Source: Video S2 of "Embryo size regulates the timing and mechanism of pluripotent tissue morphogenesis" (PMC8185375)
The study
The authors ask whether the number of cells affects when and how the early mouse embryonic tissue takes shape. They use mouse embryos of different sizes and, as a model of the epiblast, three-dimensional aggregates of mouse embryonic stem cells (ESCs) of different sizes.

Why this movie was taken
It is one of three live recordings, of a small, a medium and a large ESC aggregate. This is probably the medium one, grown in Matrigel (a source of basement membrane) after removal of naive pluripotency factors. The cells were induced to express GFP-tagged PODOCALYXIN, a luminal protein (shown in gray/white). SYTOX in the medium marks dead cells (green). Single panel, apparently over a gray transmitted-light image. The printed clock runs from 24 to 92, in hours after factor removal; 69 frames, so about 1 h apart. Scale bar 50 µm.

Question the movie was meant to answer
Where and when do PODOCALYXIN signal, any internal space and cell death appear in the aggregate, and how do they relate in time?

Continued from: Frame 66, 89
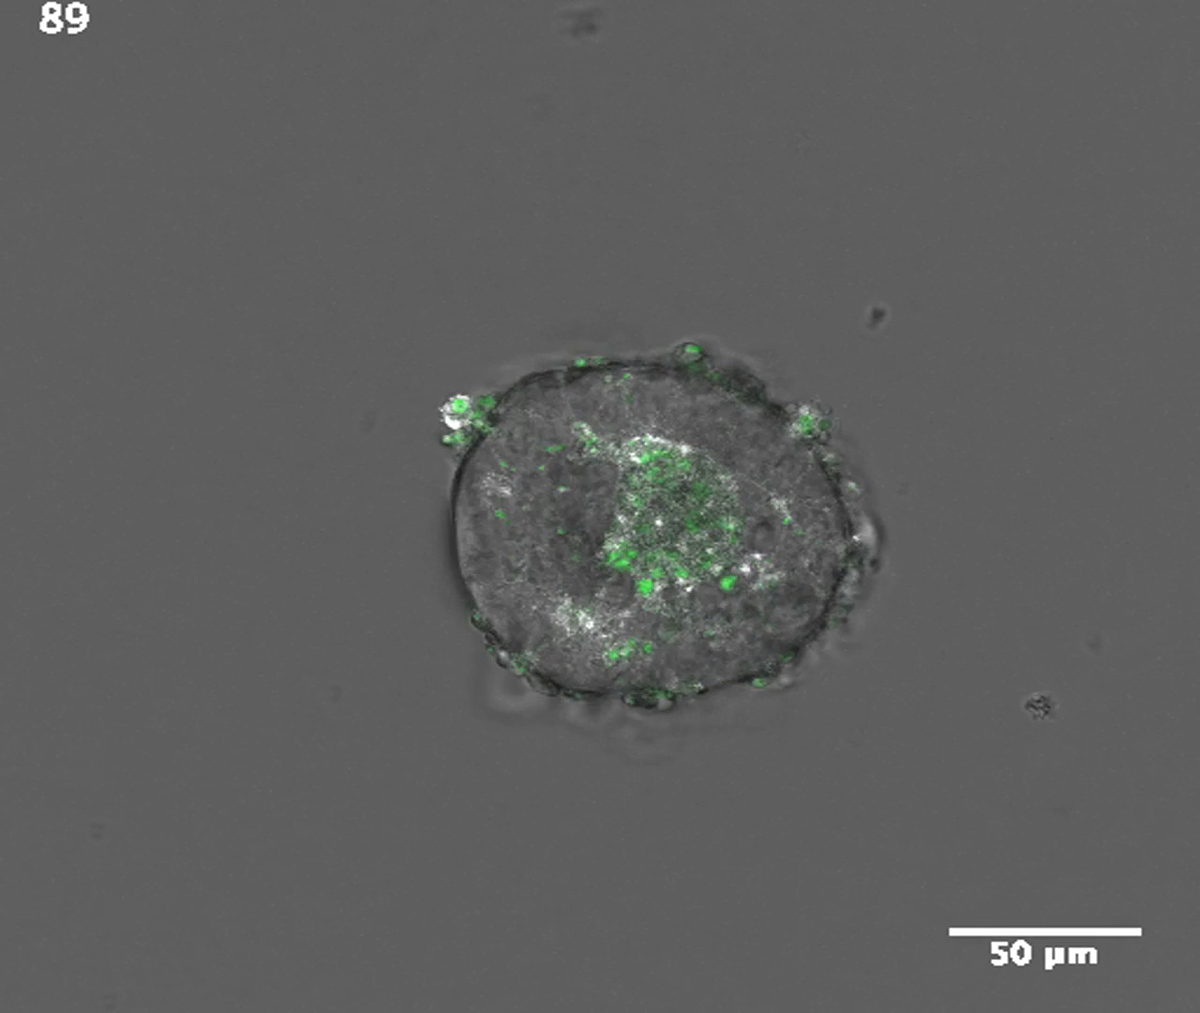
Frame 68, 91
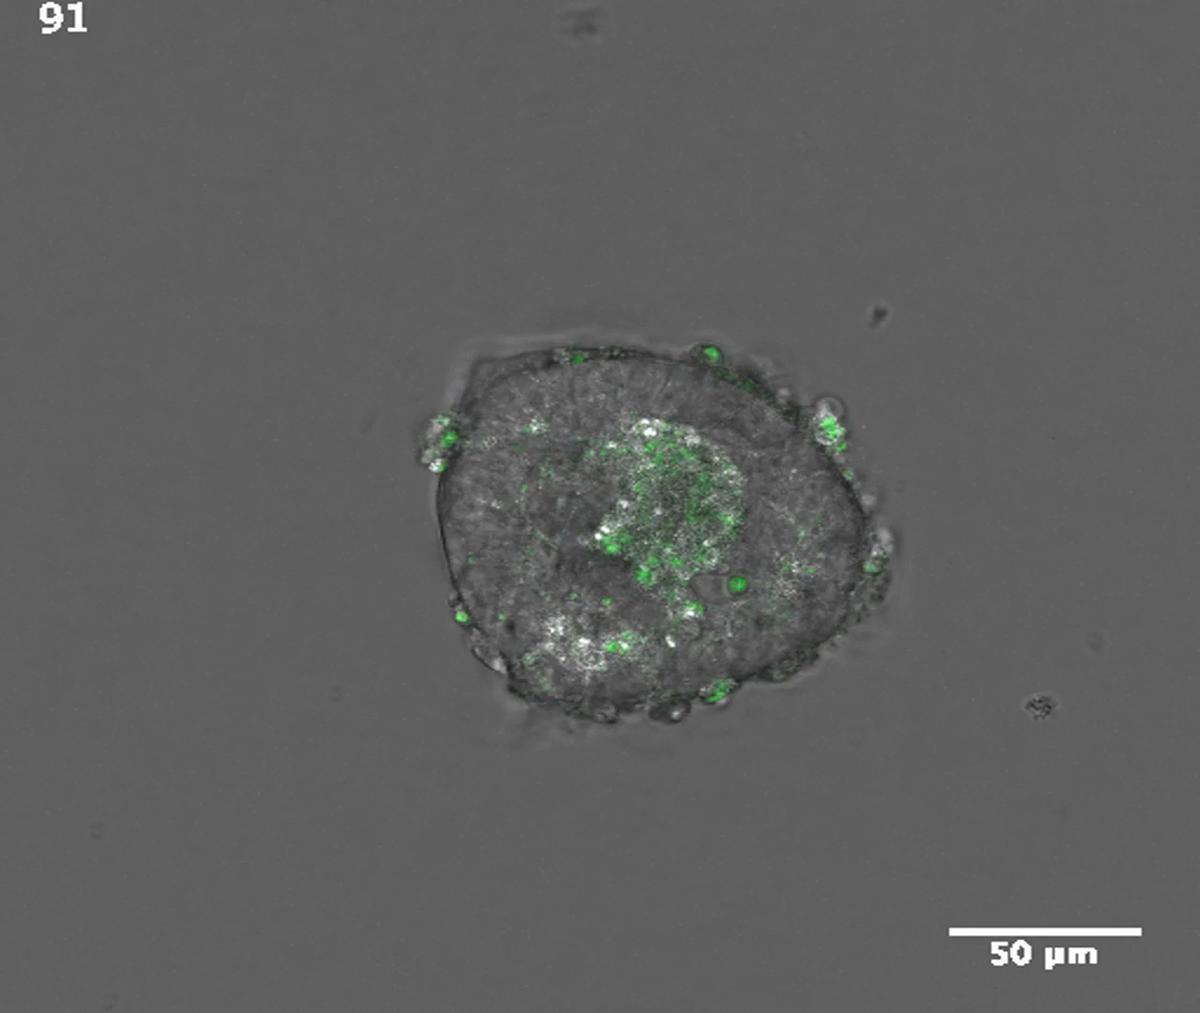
The outer epithelium is enlarging rapidly around a lumen that remains packed with debris, and a secondary apical site in the lower-left wall is becoming more convincing. The aggregate reaches about 112 by 96 µm while the main compartment stays about 34 µm wide, although some flattening or focal change may add to the apparent growth. By 91 h fine radial borders in the upper wall fit tall, apically inward cells.

The lower-left PODOCALYXIN patch persists and widens beside SYTOX fragments, so it may be a small debris-filled lumen. A trail of fragments now extends below the main compartment, but no lined channel joins the two. In the right wall, a PODOCALYXIN strand again runs alongside the lumen at 90 h, about 10 µm outside it, and breaks into faint patches by 91 h, so it is a recurring but unstable feature in this plane.

The upper-left tongue shortens by 90 h, leaving only a separate focus at 91 h, so the stable side cleft I favoured at 89 h now looks less likely.

A SYTOX-positive body about 5 µm across beside the lumen is smoothly rounded at 90–91 h, next to a clear, outlined profile at 91 h. This could be a condensed nucleus in a dying or engulfed cell, or a small vacuole. No clear main cavity is resolved.

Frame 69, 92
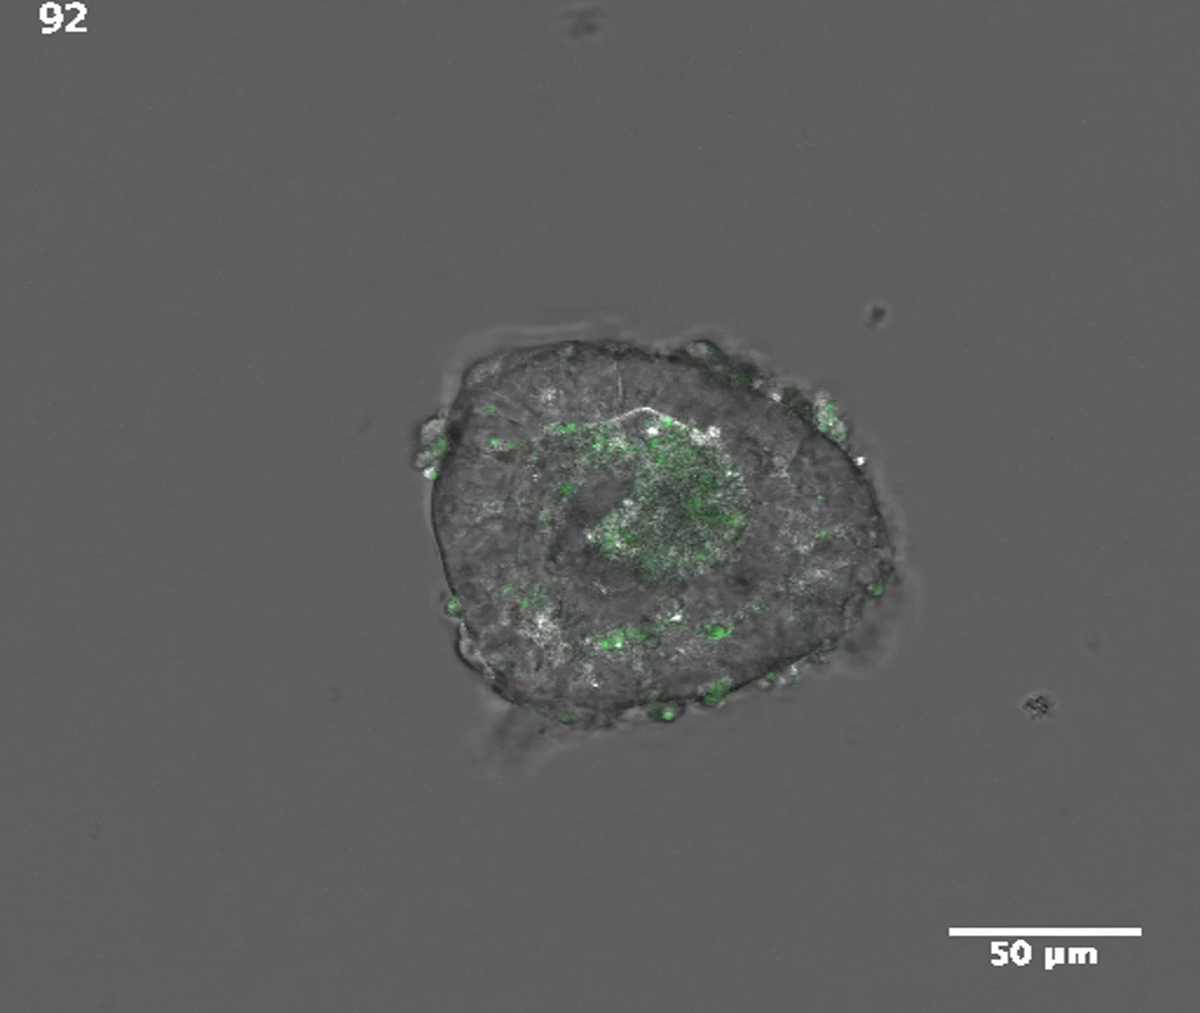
The outer epithelium ends the recording with a polarised wall around a debris-packed compartment, not an open cavity. PODOCALYXIN now forms a sharp, peaked line about 20 µm long along the compartment's upper border, and a straight cell border runs from near it toward the rim, as expected of tall cells with an apical surface facing inward. Surface debris also changes focus, so a shift of optical plane probably explains much of this sudden clarity and the loss of the rounded SYTOX-positive body and its neighbouring profile.

SYTOX fragments again reach the upper left and curve around a darker inward bulge, probably wall cells, which revives a folded or branched lumen. The lower-left PODOCALYXIN patch weakens, and a row of SYTOX fragments below the compartment is separated from it by wall, so a second lumen remains unproven.

The aggregate reaches about 118 by 99 µm. Overall, PODOCALYXIN clustering precedes visible death, and a shared debris-filled compartment follows; by 92 h no clear cavity is resolved.

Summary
The aggregate builds an epithelium from outside in. Known work suggests that matrix contact through integrins supports polarity and survival, and that cells deliver PODOCALYXIN to the opposite, apical side (PMC3991392, PMC7966855). At 24 h, lobed cells already carry a central PODOCALYXIN patch and weaker clusters, but these sites shift or fade until about 42 h. The surface smooths between 44 and 56 h as clefts close, while SYTOX fragments multiply from 46 h, forming an interior cluster by 49 h. At 60 h two PODOCALYXIN-bordered, debris-filled domains flank a central cell mass; by 62–64 h they appear as one compartment. Probably inner cells die while outer cells survive and polarise, though matrix dependence was not tested and some outer-layer cells die too. At 73 h a PODOCALYXIN-lined, debris-packed compartment sits inside a wall with radial cell borders. It stays about 33 µm wide until 91 h while the aggregate grows from about 88 by 74 µm (77 h) to 118 by 99 µm (92 h). SYTOX-positive area in the wall section rises from about 100 µm² at 80–82 h to over 300 µm² at 90–92 h, and death continues at the surface.

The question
The movie answers this partly. PODOCALYXIN comes first, in the interior at 24 h, before SYTOX specks are visible (first at 42 h). Death becomes conspicuous inside from 46–49 h. Debris-filled domains bordered by PODOCALYXIN, probably early lumens, are evident by 54–60 h, and a shared compartment by 62–64 h, best seen at 73 h. PODOCALYXIN then lines much of its edge and mixes with the debris. At 86 and 92 h it is still packed, so no clear, open cavity is resolved. The companion recordings bracket this aggregate in size. The smaller one gathers PODOCALYXIN at one centre by 39–42 h, before interior SYTOX, which stays sparse (at most about 6% of the inner section in the frames measured, against up to 24% here), and shows a small PODOCALYXIN-ringed clear space at 92 h; the larger one has several separate PODOCALYXIN- and debris-filled pockets at 77–85 h. The order fits clearance of inner cells helping to make space in larger aggregates, but one example per size does not prove it. One plane and hourly frames could miss a small lumen or earlier death.

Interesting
1. The wall outgrows the lumen from 77 to 91 h. Fluid secretion may be weak, the epithelium leaky, or debris obstructive. I am fairly sure of the mismatch in this plane, unsure of the cause. Test with 3D volumes, a fluid-phase tracer, and activation or inhibition of ion transport.

2. PODOCALYXIN appears repeatedly outside the main lumen: a patch in the lower-left wall from about 83 to 92 h, near SYTOX fragments, and a strand in the right wall, alongside the lumen, at 87 and 90 h. These could be second lumens, branches or folds of the main one, or dying cells' membranes. Confidence is low. Test with z-stacks and staining for aPKC, ZO-1 and cleaved caspase-3; induced PODOCALYXIN may itself promote extra apical sites, so compare uninduced aggregates.

3. SYTOX-positive bodies approach the lumen at 75–79 h, while others lie progressively outward at 79–83 h. Wall cells may be extruded both apically and basally, perhaps from crowding or lost polarity. Confidence is moderate for death in the wall, low for direction. Test with faster 3D imaging of sparsely labelled cells and a caspase reporter.

